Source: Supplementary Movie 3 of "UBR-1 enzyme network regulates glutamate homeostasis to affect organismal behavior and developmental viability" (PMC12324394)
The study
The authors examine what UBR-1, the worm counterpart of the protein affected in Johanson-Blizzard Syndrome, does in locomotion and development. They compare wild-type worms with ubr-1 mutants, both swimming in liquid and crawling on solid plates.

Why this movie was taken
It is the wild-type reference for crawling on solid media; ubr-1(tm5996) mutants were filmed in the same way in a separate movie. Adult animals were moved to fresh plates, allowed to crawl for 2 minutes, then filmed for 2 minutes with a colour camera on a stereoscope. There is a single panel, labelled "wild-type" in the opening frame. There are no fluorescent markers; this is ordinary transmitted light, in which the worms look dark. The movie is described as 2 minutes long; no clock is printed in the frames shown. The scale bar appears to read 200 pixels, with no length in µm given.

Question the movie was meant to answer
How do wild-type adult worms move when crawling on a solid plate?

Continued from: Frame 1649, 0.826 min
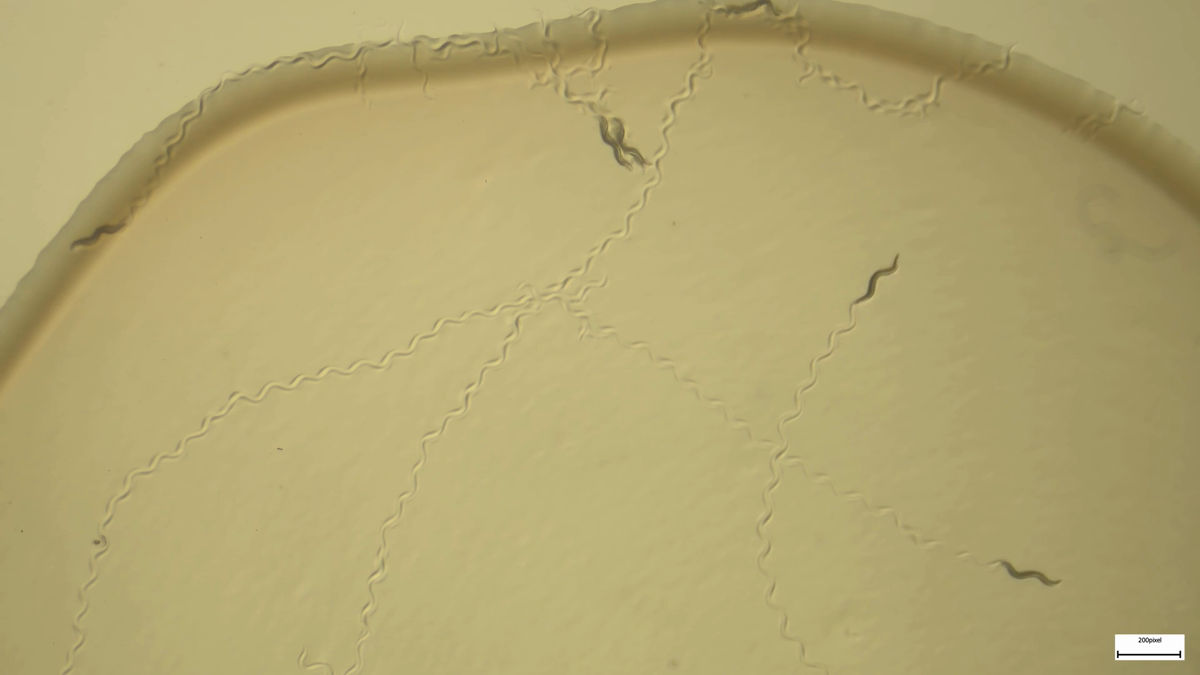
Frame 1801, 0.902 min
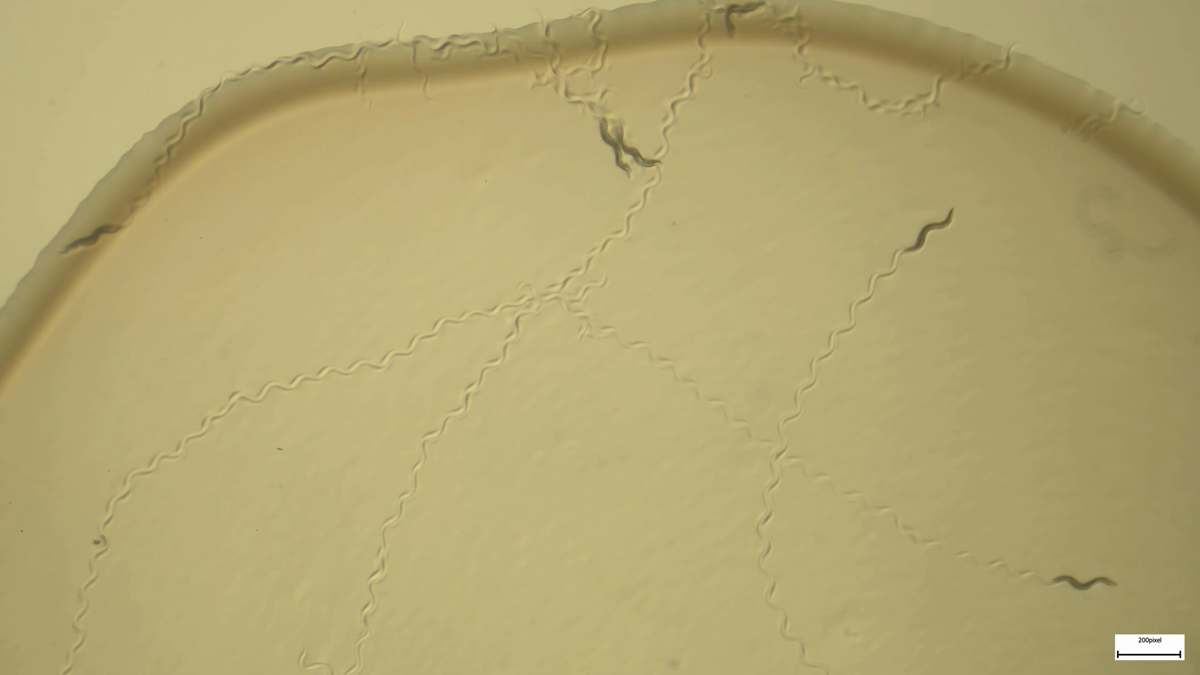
The right rim worm turns straight out of its reversal: backing stops, and within about 2 seconds its leading end swings sharply inward across the rim, then keeps lengthening that bend while the rear slides forward again. Strong one-sided head and neck contraction probably makes the bend. A reversal, then a sharp turn, then forward movement is a known reorientation sequence [PMC4653917], and this is a shallow version of it, although the worm has yet to leave on the new course.

The two worms inside the rim keep crawling forward with different rhythms and matching strides. The worm that crossed the track beats about once every 2.2 seconds and gains about 0.9 body length in 4.6 seconds; the central worm beats about every 2.7 seconds and gains about 0.7. Both advance a little over 0.4 length per cycle, so bending frequency again accounts for the difference. The central worm's path levels off gradually, a gentle steering change without a reversal.

The paired worms' leading ends splay apart while their rears stay together, one reaching the neighbouring track, so contact does not hold their heads in step. The left rim worm slows to about a tenth of a length.

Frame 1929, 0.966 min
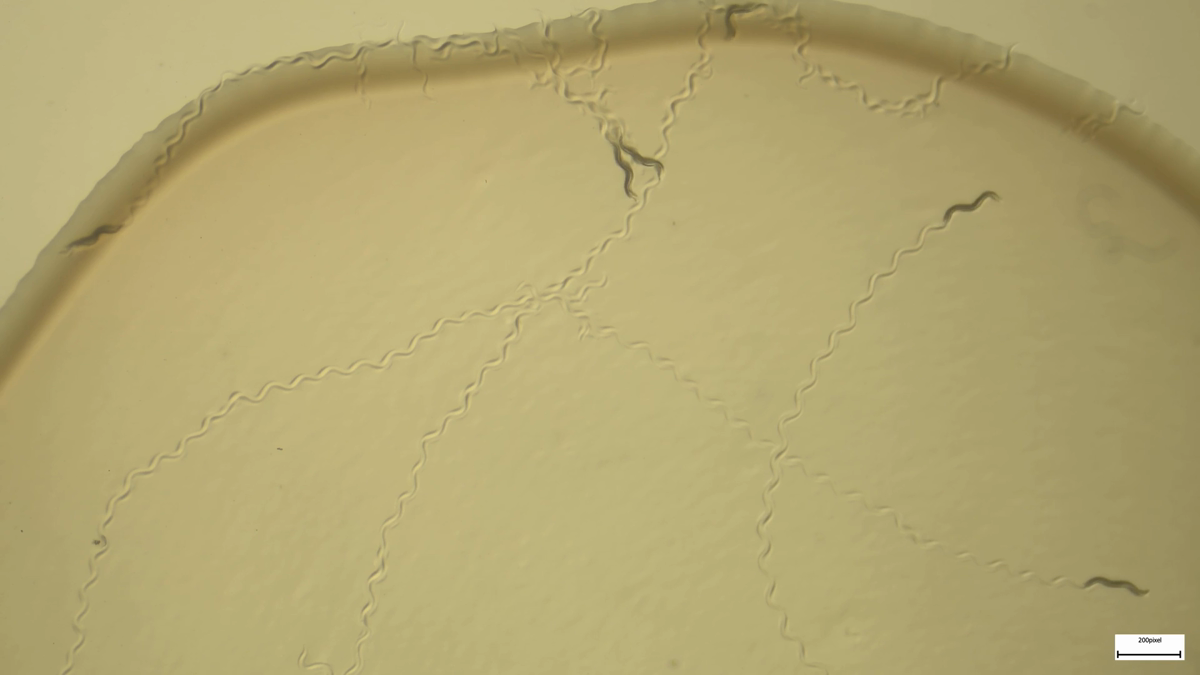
The central worm's long run comes to a halt: it gains about 0.4 body length in the first half of the interval, then over the last second or so almost stops, its leading tip nearly still on the gel. A fall in forward drive would explain a stop without collapse of the body wave.

The worm that crossed the track keeps running while steering. Its path has curved to the right throughout its run and now swings toward the heading of the rim, without a reversal or sharp turn. Its leading tip still crosses from side to side in about 2.5 seconds, so rhythmic head bending continues while neck muscle drive is probably biased toward one side. It gains about 0.55 length in 3.8 seconds, slower than before. Both slow together though far apart, possibly by chance, since each has varied its speed before.

The more mobile worm of the pair slides about 0.4 length past its neighbour, whose leading tip hardly moves, so it again overtakes without visible escape. The left rim worm has essentially stopped. The right rim worm holds its inward bend with little travel, so its turn has not yet become a departure.

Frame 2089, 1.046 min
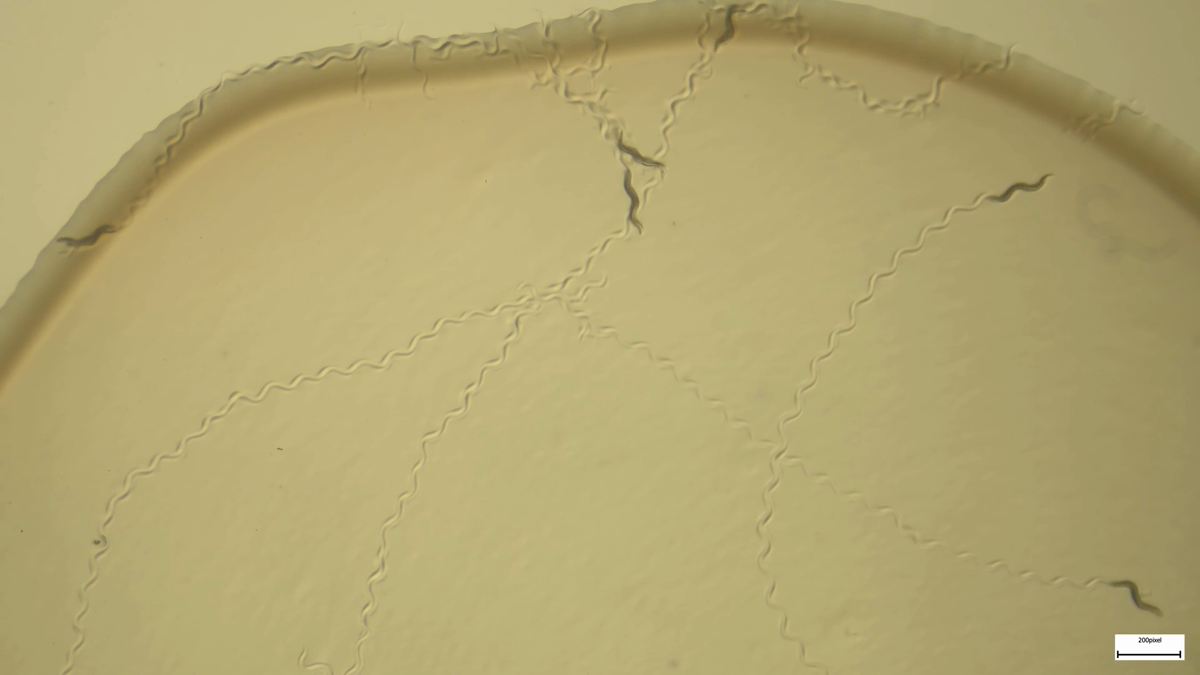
The central worm makes a brief reversal and then turns. It stays stopped at first, then its head, middle and rear all slide back by about a tenth of a body length in 1–1.5 seconds, leaving the mark of its tip ahead of it. It then bends its leading end strongly to its right and moves off on a steeper course. The whole body backing together makes a short reversal, probably AVA-driven, more likely than a pause with head withdrawal; strong one-sided head and neck contraction then sets the new heading. The abandoned tip mark resembles the short spurs at the track junction, which supports reading those as earlier reversals or probes. Its net gain is only about a third of a length in 4.8 seconds.

The crossing worm instead continues steering without stopping, gaining about 0.7 length as its path keeps curving gradually to the right. The same genotype therefore redirects itself abruptly or gently.

The right rim worm slides about a quarter of a length inward behind its bent end, so the turn that followed its own reversal is now carrying its body. The pair's mover advances about half a length, leaving its neighbour in place, while the left rim worm re-bends with little travel.

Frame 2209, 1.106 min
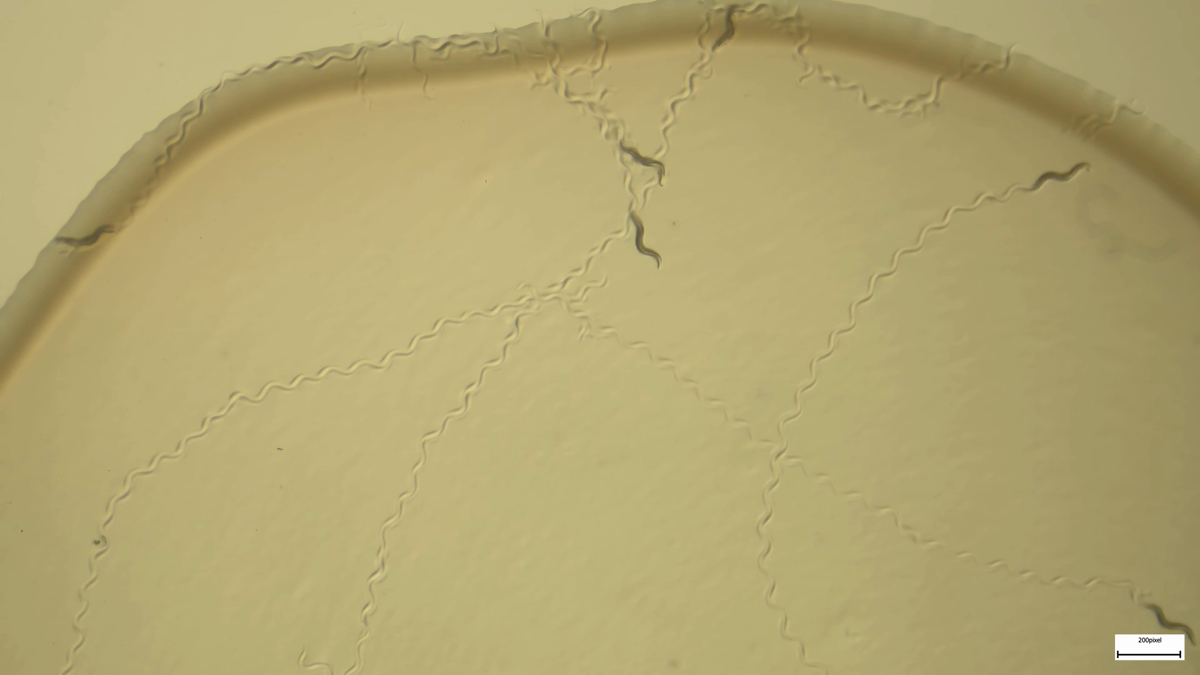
The mover of the pair breaks contact and runs free: it gains about half a length in 3.6 seconds, bending its leading tip to one side midway and then following that new course, while its rear clears the neighbour. Sustained forward drive plus one-sided head bending would explain this. Its pace now nearly matches the two runners, so "slow foraging" no longer describes it well. The neighbour stays in place but hooks its leading end, so local head bending continues without propulsion along the body.

The central worm gains about 0.6 length on its new steeper course with no further backing, so the earlier interruption was brief and the redirected path has held. The crossing worm still runs without stopping but slows to a little over half a length, its path now turned more nearly alongside the rim.

Both rim worms barely shift. The right one does not follow its bent end any farther, so reorientation there remains unproven.

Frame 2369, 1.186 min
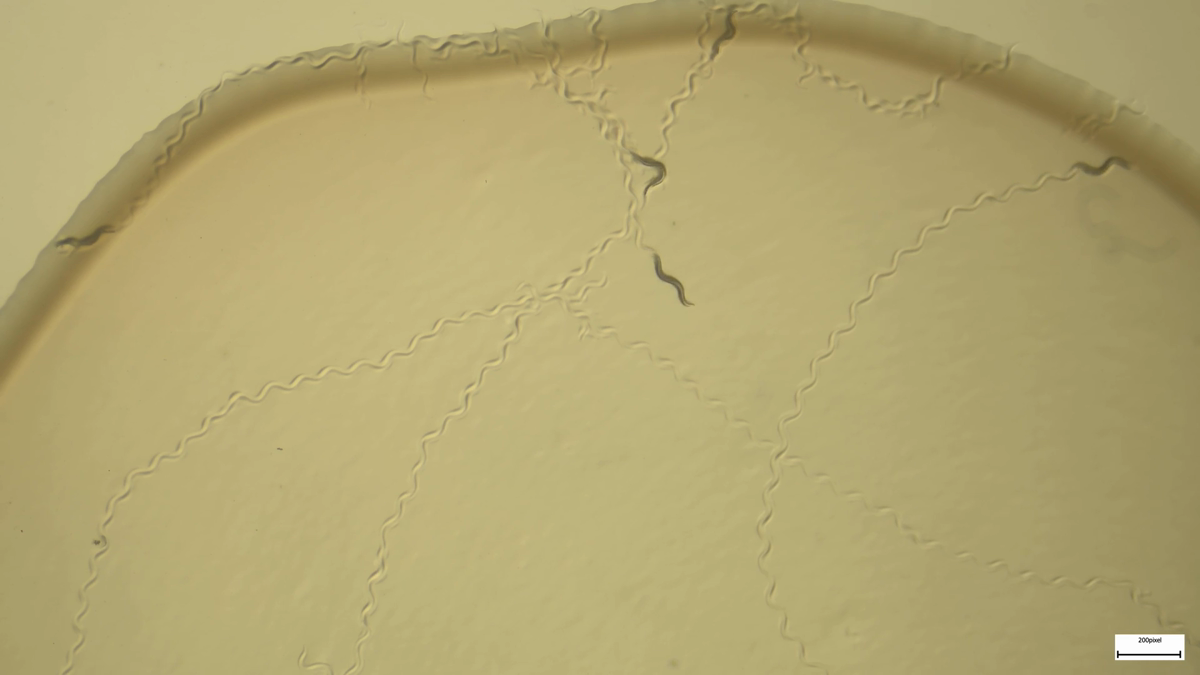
The neighbour left behind by the mover now turns its local hook into travel. Its leading end bends back toward the old groove, and over about 5 seconds the sharp bend is followed by more of the body while its rear advances by roughly a quarter to a third of a length. The earlier hook was therefore probably the start of a reorientation: strong one-sided head and neck contraction passed on to the body wall muscles behind. It may be slotting into the existing groove, which could help guide the turn.

The mover stays in a steady run, gaining about two-thirds of a length on its new course with a swing roughly every 3 seconds and a fresh wavy track, so its departure was no brief burst. The crossing worm gains about 0.55 length without stopping, its leading tip reaching the rim's inner margin. Its pace had already fallen well below its earlier best before it got there, so the rim did not start its slowing. The central worm runs out of view, so its redirected path held to the end. Both rim worms barely travel.

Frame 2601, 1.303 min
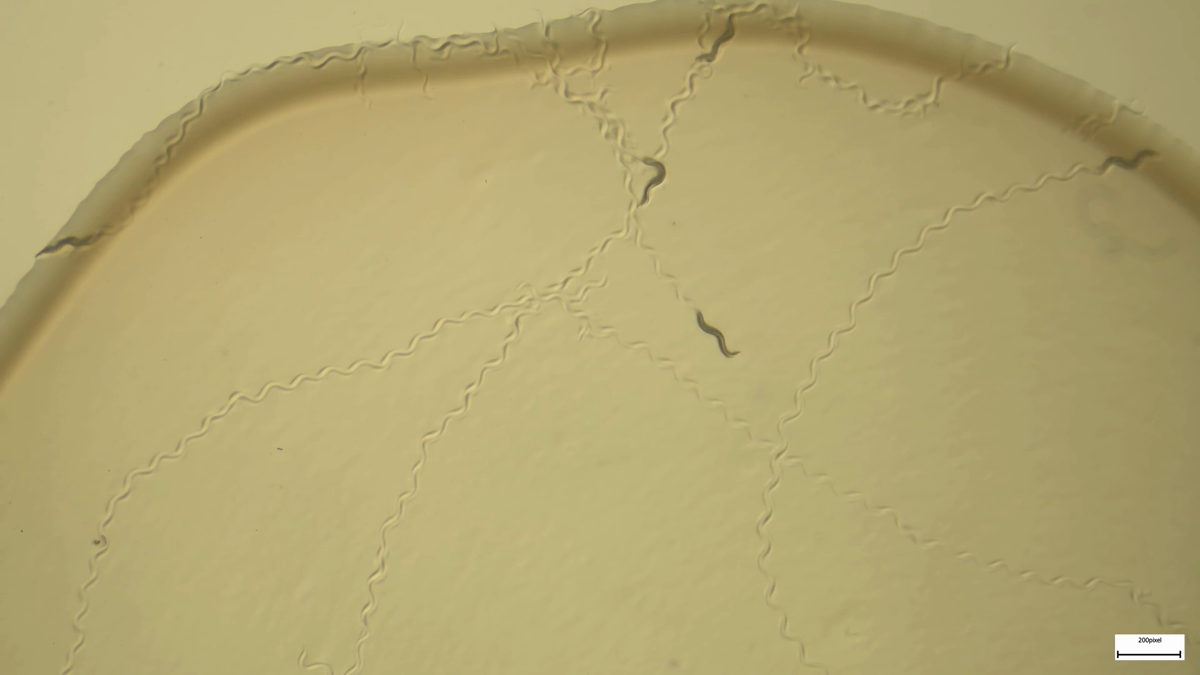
The mover keeps running forward on its new course, but its beat slows toward the end. Over 7 seconds it gains about 0.9 body length, with its leading tip taking about 3 seconds per swing at first and nearly 4 by the last. It gains about 0.4 length per cycle, so bend frequency explains most of this slowing, probably through weaker drive to the head and body motor circuit.

The crossing worm slows more, to about a third of a length, as its front end enters the rim. Thicker food could contribute: slowing within seconds of food entry depends on serotonin in food-deprived worms, while the dopamine-dependent form builds over minutes [PMC13401234]. Greater drag or a surface slope could do the same, and part of its slowing came before the rim.

The neighbour left behind creeps about a tenth of a length: its body slides through a bend that stays fixed on the gel, and its leading tip enters the old groove, strengthening the reorientation reading. The left rim worm pauses, then gains about a quarter of a length outward, while the right one edges inward along an existing track.

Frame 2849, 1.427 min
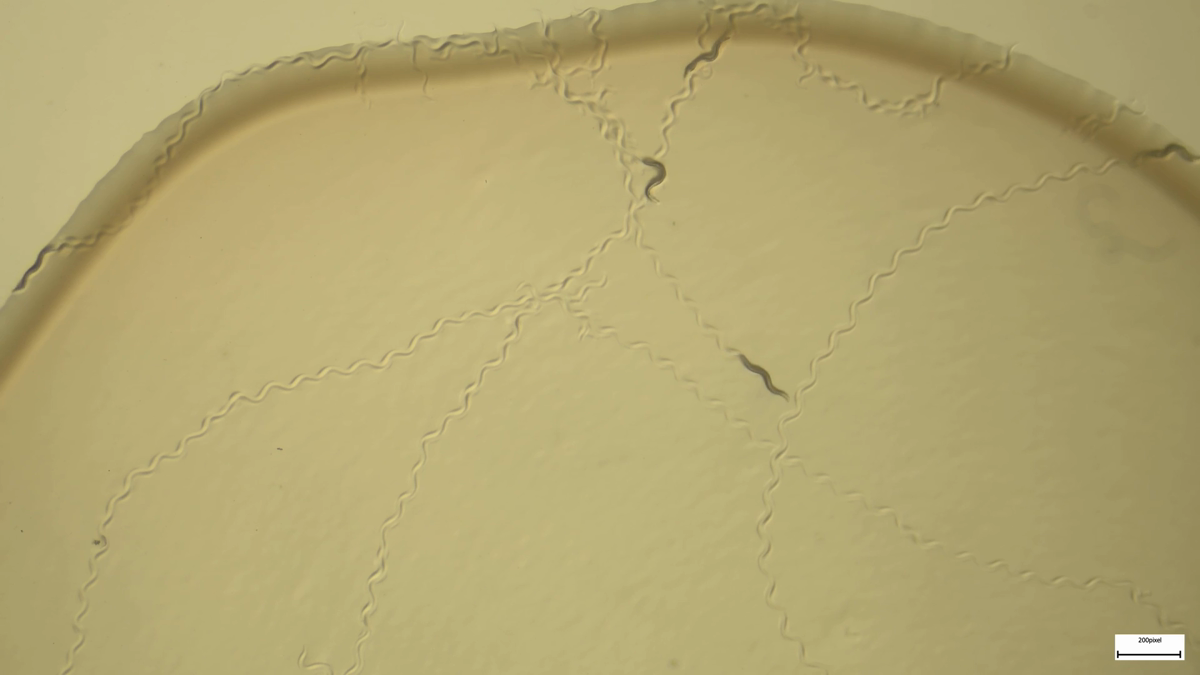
The neighbour left behind interrupts its turn with a tiny reversal: after nosing into the old groove, it slides back about a tenth of a length over 2–3 seconds, then edges forward with its leading end bent to the opposite side. A short shift from B-type to A-type motor neuron drive, followed by renewed head bending, would explain this. The groove therefore did not simply capture it, as I suggested earlier.

The mover keeps running forward, gaining about 0.8 body length in 7.4 seconds. Its leading tip takes about 3.6 seconds per swing at first and about 3 by the end, so the slower rhythm is already recovering, at about 0.4 length per cycle.

The crossing worm stays slow on the rim, gaining about 0.6 length. The left rim worm instead speeds up, covering about half a length while steering along the outer margin, so rim drag alone cannot set speed; internal arousal probably matters too. The right rim worm slides about 0.3 length inward along an existing track, so the turn that began with its reversal is now carrying it toward the rim's inner margin.

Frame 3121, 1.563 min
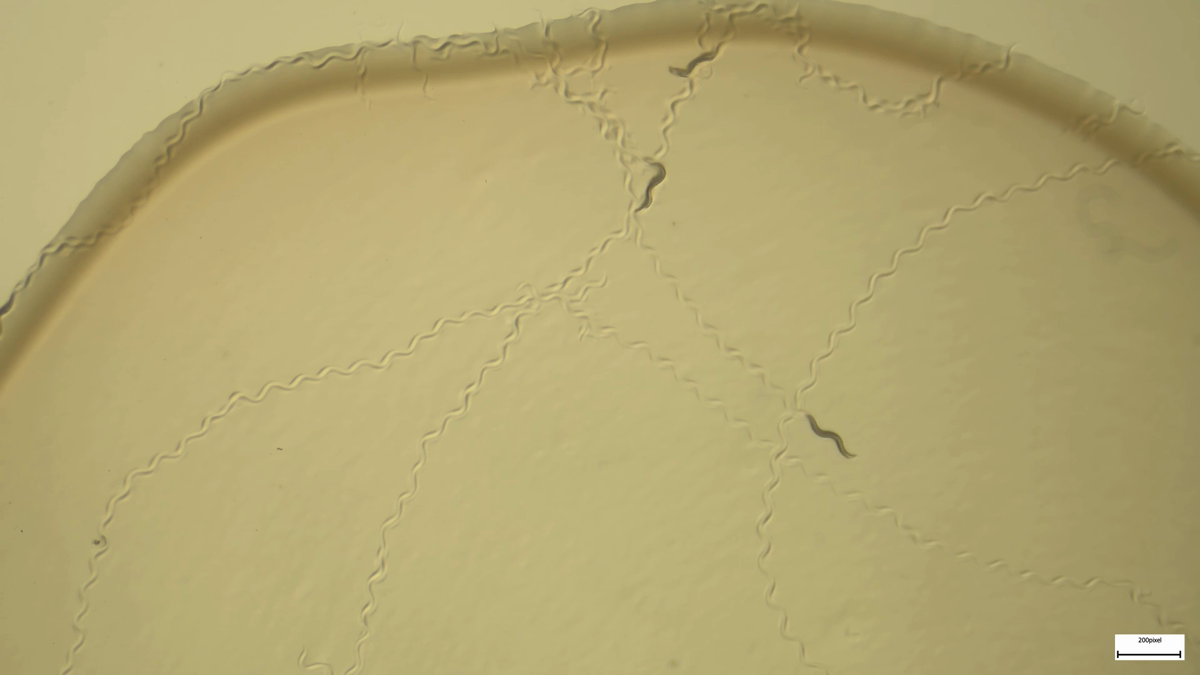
The mover speeds up again during its forward run, gaining about 1.15 body lengths in 8 seconds. Its leading tip swings roughly every 3 seconds, against 3.6 at its slowest, while gain per cycle stays near 0.4 length. Forward drive to the head and body motor circuit probably rose. It crosses the older track without pausing or following it, as the crossing worm did.

The neighbour left behind resumes forward bending with no further reversal: its leading end extends about a quarter of a length along the old groove while its rear barely moves, partly opening the hook. The groove may channel it after all, but only weakly.

The right rim worm bends its leading end sideways out of the track it was following and slides slightly, so head steering overrides the groove. The crossing worm leaves view along the rim, and the left rim worm is partly out of view, still moving along its outer side.

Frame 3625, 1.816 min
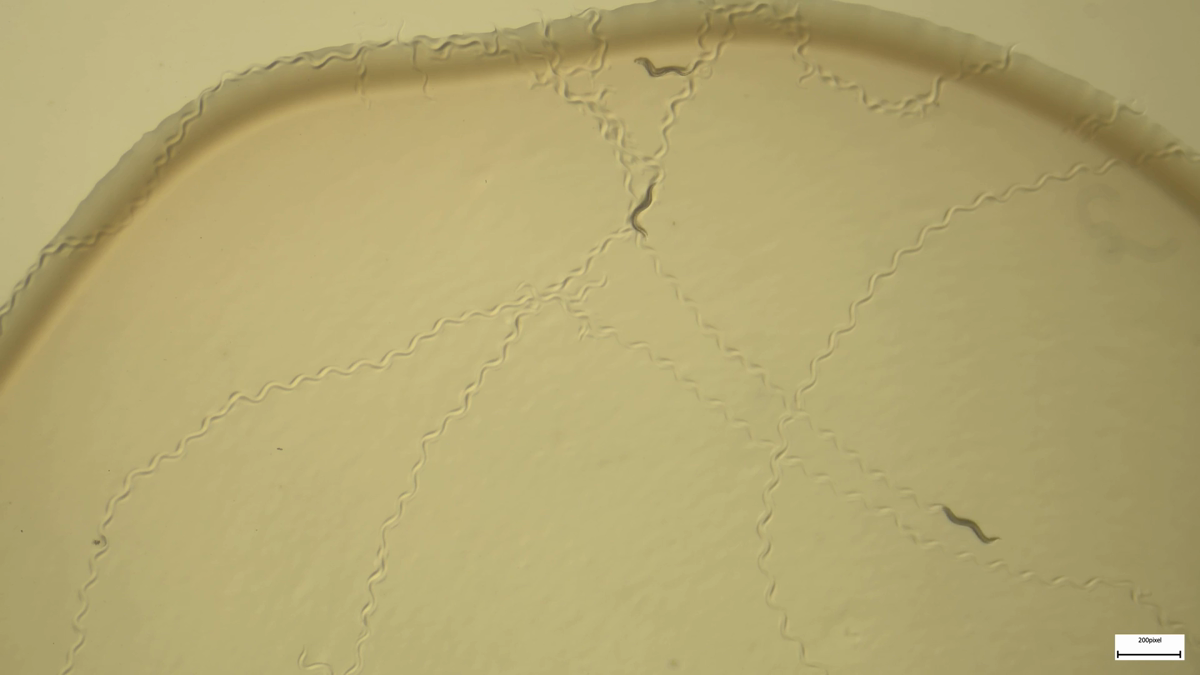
The mover holds its forward run without a visible reversal, gaining roughly 2.1 body lengths in 15 seconds, close to its previous speed. Its leading tip completes about five swings at close to 3 seconds each, with about 0.4 length gained per swing. Its fresh, regularly waved track shows that bends kept passing along the body with little slip, consistent with sustained B-type motor neuron drive. It now runs beside an older track without joining it.

The neighbour left behind completes its turn: its rear feeds through the former hook, advancing about a third of a length, and the body straightens. At the track junction its leading tip first points toward the left branch, draws back slightly, then bends into the branch the mover probably laid. Alternating head bending could sample both routes, though whether it will follow is open.

The right rim worm slides about 0.4 length behind its sideways bend and out of its groove. Its new course runs alongside the rim's inner margin, so its reorientation has carried it across the rim but not away from it. The left rim worm has left view.

